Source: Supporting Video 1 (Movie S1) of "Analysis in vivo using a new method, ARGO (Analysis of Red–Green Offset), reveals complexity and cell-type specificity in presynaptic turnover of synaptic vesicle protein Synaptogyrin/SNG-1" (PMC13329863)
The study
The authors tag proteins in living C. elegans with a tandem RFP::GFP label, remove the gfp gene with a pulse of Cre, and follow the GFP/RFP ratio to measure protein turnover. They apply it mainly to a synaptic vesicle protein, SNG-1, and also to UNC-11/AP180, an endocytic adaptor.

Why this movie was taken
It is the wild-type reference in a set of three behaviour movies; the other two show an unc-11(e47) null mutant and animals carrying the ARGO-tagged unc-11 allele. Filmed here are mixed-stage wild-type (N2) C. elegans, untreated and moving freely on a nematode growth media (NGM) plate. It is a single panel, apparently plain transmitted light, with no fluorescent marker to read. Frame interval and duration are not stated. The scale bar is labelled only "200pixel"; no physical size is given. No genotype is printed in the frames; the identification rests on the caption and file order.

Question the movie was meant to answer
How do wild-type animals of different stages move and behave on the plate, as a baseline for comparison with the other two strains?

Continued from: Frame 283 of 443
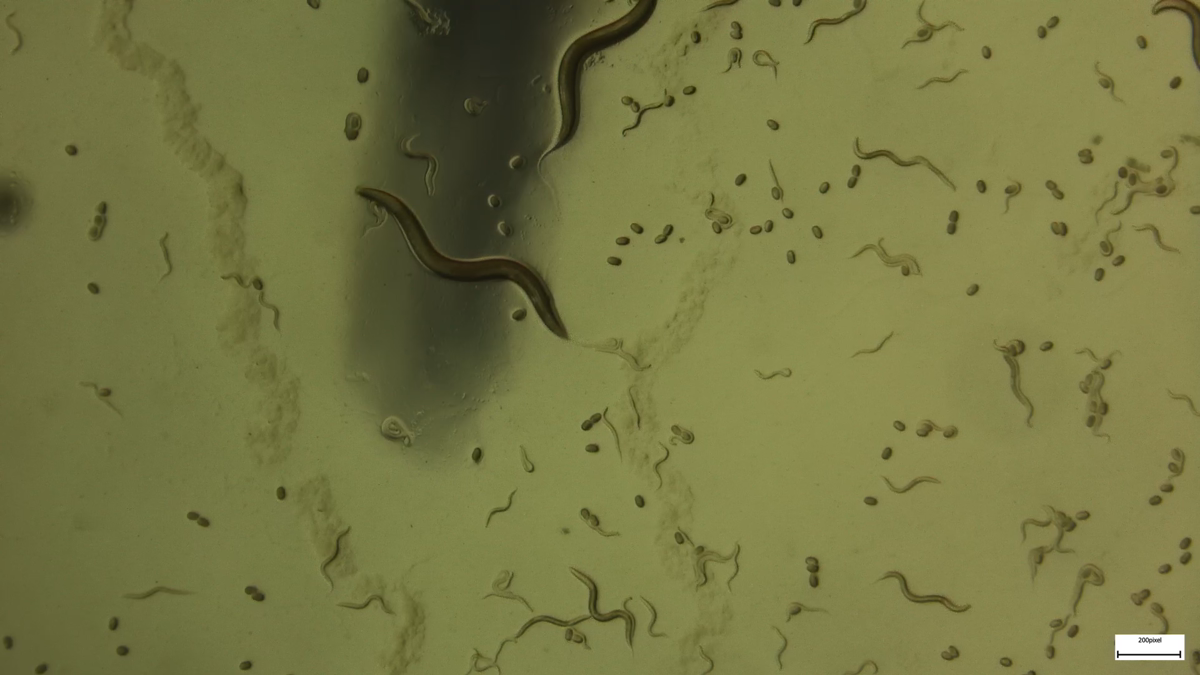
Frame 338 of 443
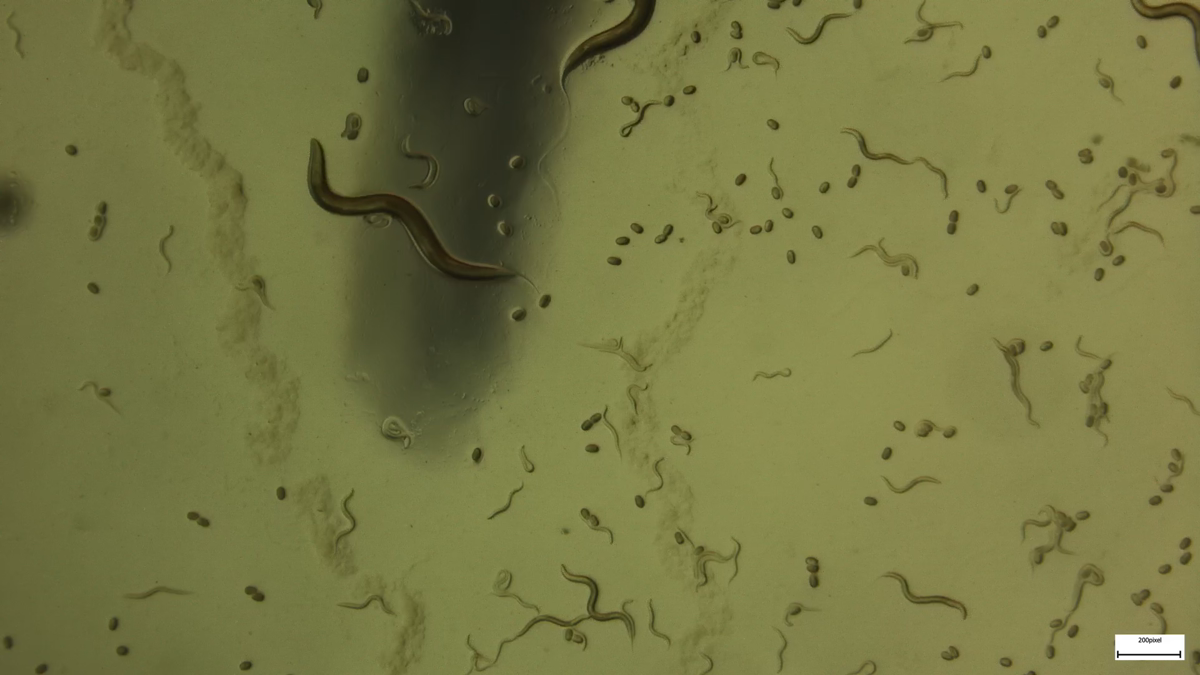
The right-hand adult keeps crawling forward, but its head goes from a small swing one way to a deep swing the other. It first dips slightly while advancing, then rears back until the neck bends nearly at a right angle. Contraction has probably switched from one set of neck muscles to the opposing set. The tail advances about a quarter of a body length, mostly in the first half of the interval, so progress slows as the head swings. There is still no reversal, and such pauses look like ordinary variation.

Its tail uncovers an egg that had lain beneath it. That egg was already on the agar in the opening frames, before this worm arrived, so the worm crawled over it and did not lay it. The small curled larva that its head crossed is now pressed against its flank and folds into a tighter coil.

The left-hand adult's tail keeps withdrawing, and the corner worm enters further. A larva that had been wound around an egg uncoils and stretches one end out, so some of the stillest-looking small larvae are only slow. A mid-sized larva near the upper edge changes its curve, and another slides along the trail near the lower left. One of the paired larvae now bends its free end into an S, so the pair is not simply inactive.

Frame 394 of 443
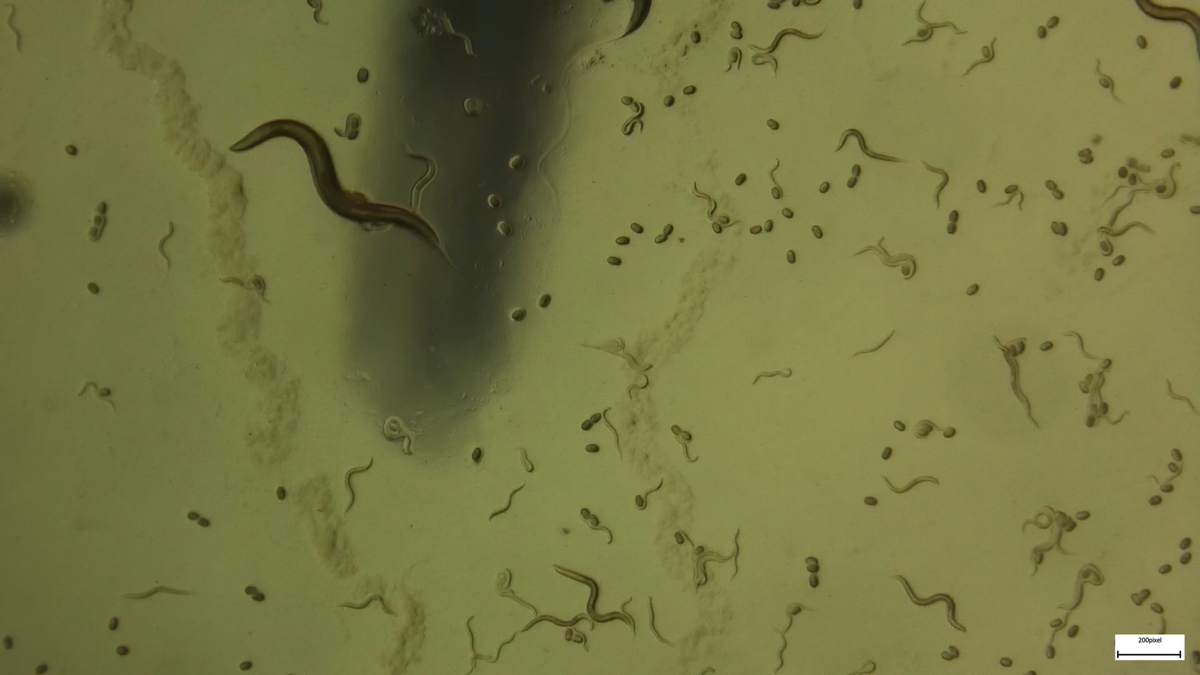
The right-hand adult lays eggs while crawling forward. Between two successive frames, at 379 to 380, a rounded mass with a film of fluid around it appears beside its mid-body, where the vulva should lie, and stays on the agar as the worm slides ahead. That patch of agar was bare before the worm reached it, and the small curled larva it crossed earlier lies against the opposite flank, so this is new material expelled from the worm. In other work, HSN neurons release serotonin and the neuropeptide NLP-3 to start egg-laying [PMC6363226], with cholinergic VC neurons active at each release, so egg-laying likewise relies on neuronal secretion.

Forward progress nearly stalls about ten frames before the mass appears and resumes just after. In other work, worms slow about a second before an egg is released and recover at once, which is attributed to VC neurons [PMC5142809]; the match in order is good, though ordinary speed variation could also explain it. The eggs emerge on the inner side of a body bend, so the vulval side was contracted there, consistent with vulval muscle activity being timed to body bends.

Its head completes another side switch, arching over and then dipping. The left-hand adult has almost left. A larva beside the right-hand adult opens its hook, and two mid-sized larvae farther right separate, one folding into an arch, so bending remains vigorous across stages.

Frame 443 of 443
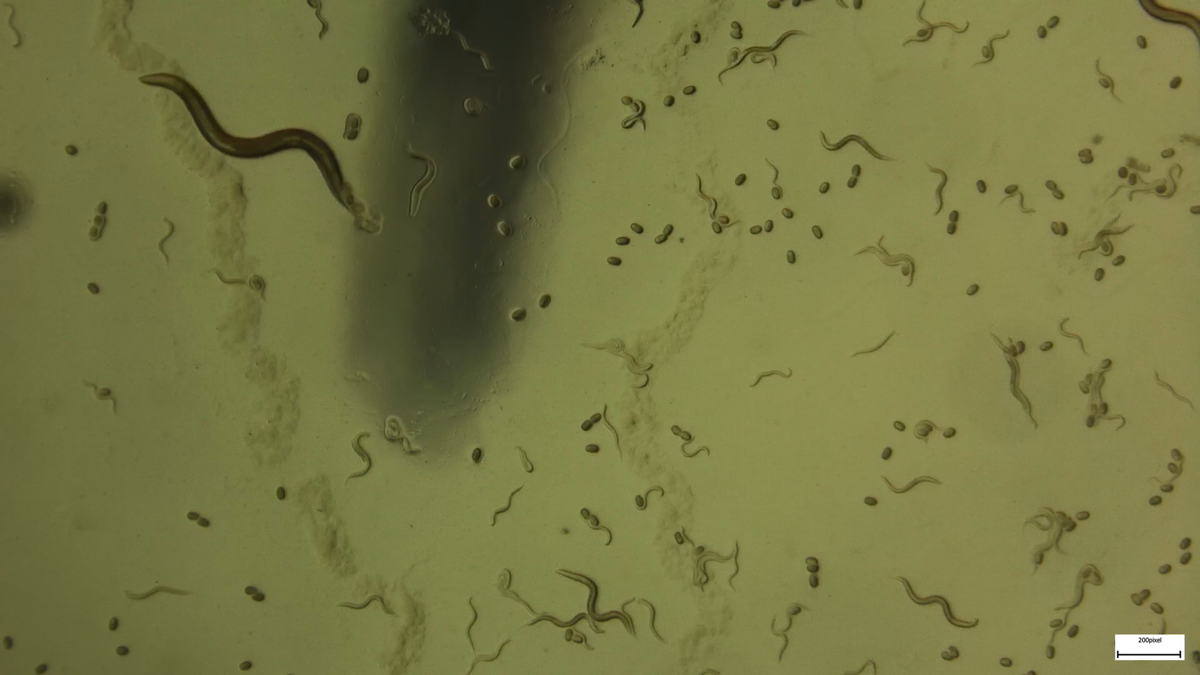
The remaining adult completes one more forward half-cycle without reversing. Its head, pointing down at first, levels and lifts to the other side, then flattens as it crosses the band of rough material, possibly bacteria. The body follows steadily, so opposing neck muscles probably still alternate and the motor neurons still pass each bend tailward. Its pace does not drop after egg-laying; it stays among the fastest of the movie.

As the tail draws past, it exposes what was laid. At least two rounded bodies about the size of the other eggs on the plate lie on the agar where the mass appeared. Next to them is a paler, irregular coil, the small larva that lay there from the start and that the worm crawled over. The two are separate, which supports egg-laying by this animal: the vulval circuit and the crawling circuit were both working within the same few dozen frames.

The other adult is down to its departing tail tip. Among the larvae, one on the right slides forward and swings its leading end to the other side, one at the top glides past a larva wound around an egg, and one at the lower left bends more tightly.

Across stages, then, the wild-type baseline is smooth, reversible bending with variable activity, plus egg-laying by a crawling adult. Without a time or size calibration it yields posture and coordination, not absolute speed.

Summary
Crawling here reads out motor neurons that must keep recycling synaptic vesicles. In other work, cholinergic neurons contract body-wall muscle on one side while GABAergic neurons relax the other, and B-type neurons pass each bend tailward.

Both adults crawled forward by alternating head bends, with bodies following bends nearly fixed on the agar; half-cycles took about 30-40 frames at first. They touched at about 113-172. The right-hand worm then bent sharply and held that bend for about 64 frames; later bends only partly cancelled it, leaving its course turned by roughly 40 degrees. The left-hand worm nearly stopped at about 180-210, then resumed. The right-hand worm covered a little over two and a half body lengths by 443; the other had almost left the field. I saw neither reverse. Larvae ranged from gliding and curling to nearly still.

The right-hand worm laid at least two eggs at frame 380. They appeared abruptly at mid-body on agar that had been bare, and stayed there. The egg uncovered at 338 and the curled larva beside the new eggs were both present in frame 1.

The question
The movie answers this partly. Wild-type adults show smooth, coordinated forward crawling, with sustained bends, clean side-switching, brief slowing and no visible reversals (frames 1, 67, 148, 283 and 443), and one lays eggs. Mid-sized larvae also glide and form, release and reverse bends (67-179 and 283-443), while many small larvae shift little. The baseline is clear for posture and coordination in large animals, weaker for the smallest. In the companion movies, adults carrying the ARGO-tagged allele cross the plate in similar smooth bends, whereas the larger unc-11(e47) animals stay coiled or barely shift. Only two adults are followed well, stages are inferred from size, and the strain identity rests on the caption. Without time or length calibration, absolute speed, bend frequency and reversal rate cannot be given.

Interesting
First, forward progress nearly stalled just before the eggs appeared and recovered straight after (370-391), and the eggs emerged on the inner side of a bend. This fits VC neurons slowing the worm at release [PMC5142809], but it is one event. Calibrated recordings of many egg-laying events, with and without VC neurons, would test it.

Second, the adults did not back away when they met (113-172), yet one changed course and the other paused soon after. Contact may be too weak to overcome the forward circuit, or both changes may be chance. I am confident that no reversal is visible, but unsure of the cause. Measured nose and tail touch, including ASH-, FLP- or PLM-ablated worms, would test this.

Third, a few small larvae keep the same posture from frame 1 to 443, as unchanged as the eggs, while neighbours move and one slowly unwinds from around an egg. They could be resting, in molting sleep, starved or dead. The stillness is clear; its cause is not. Prodding them, scoring pharyngeal pumping and filming longer would separate these.

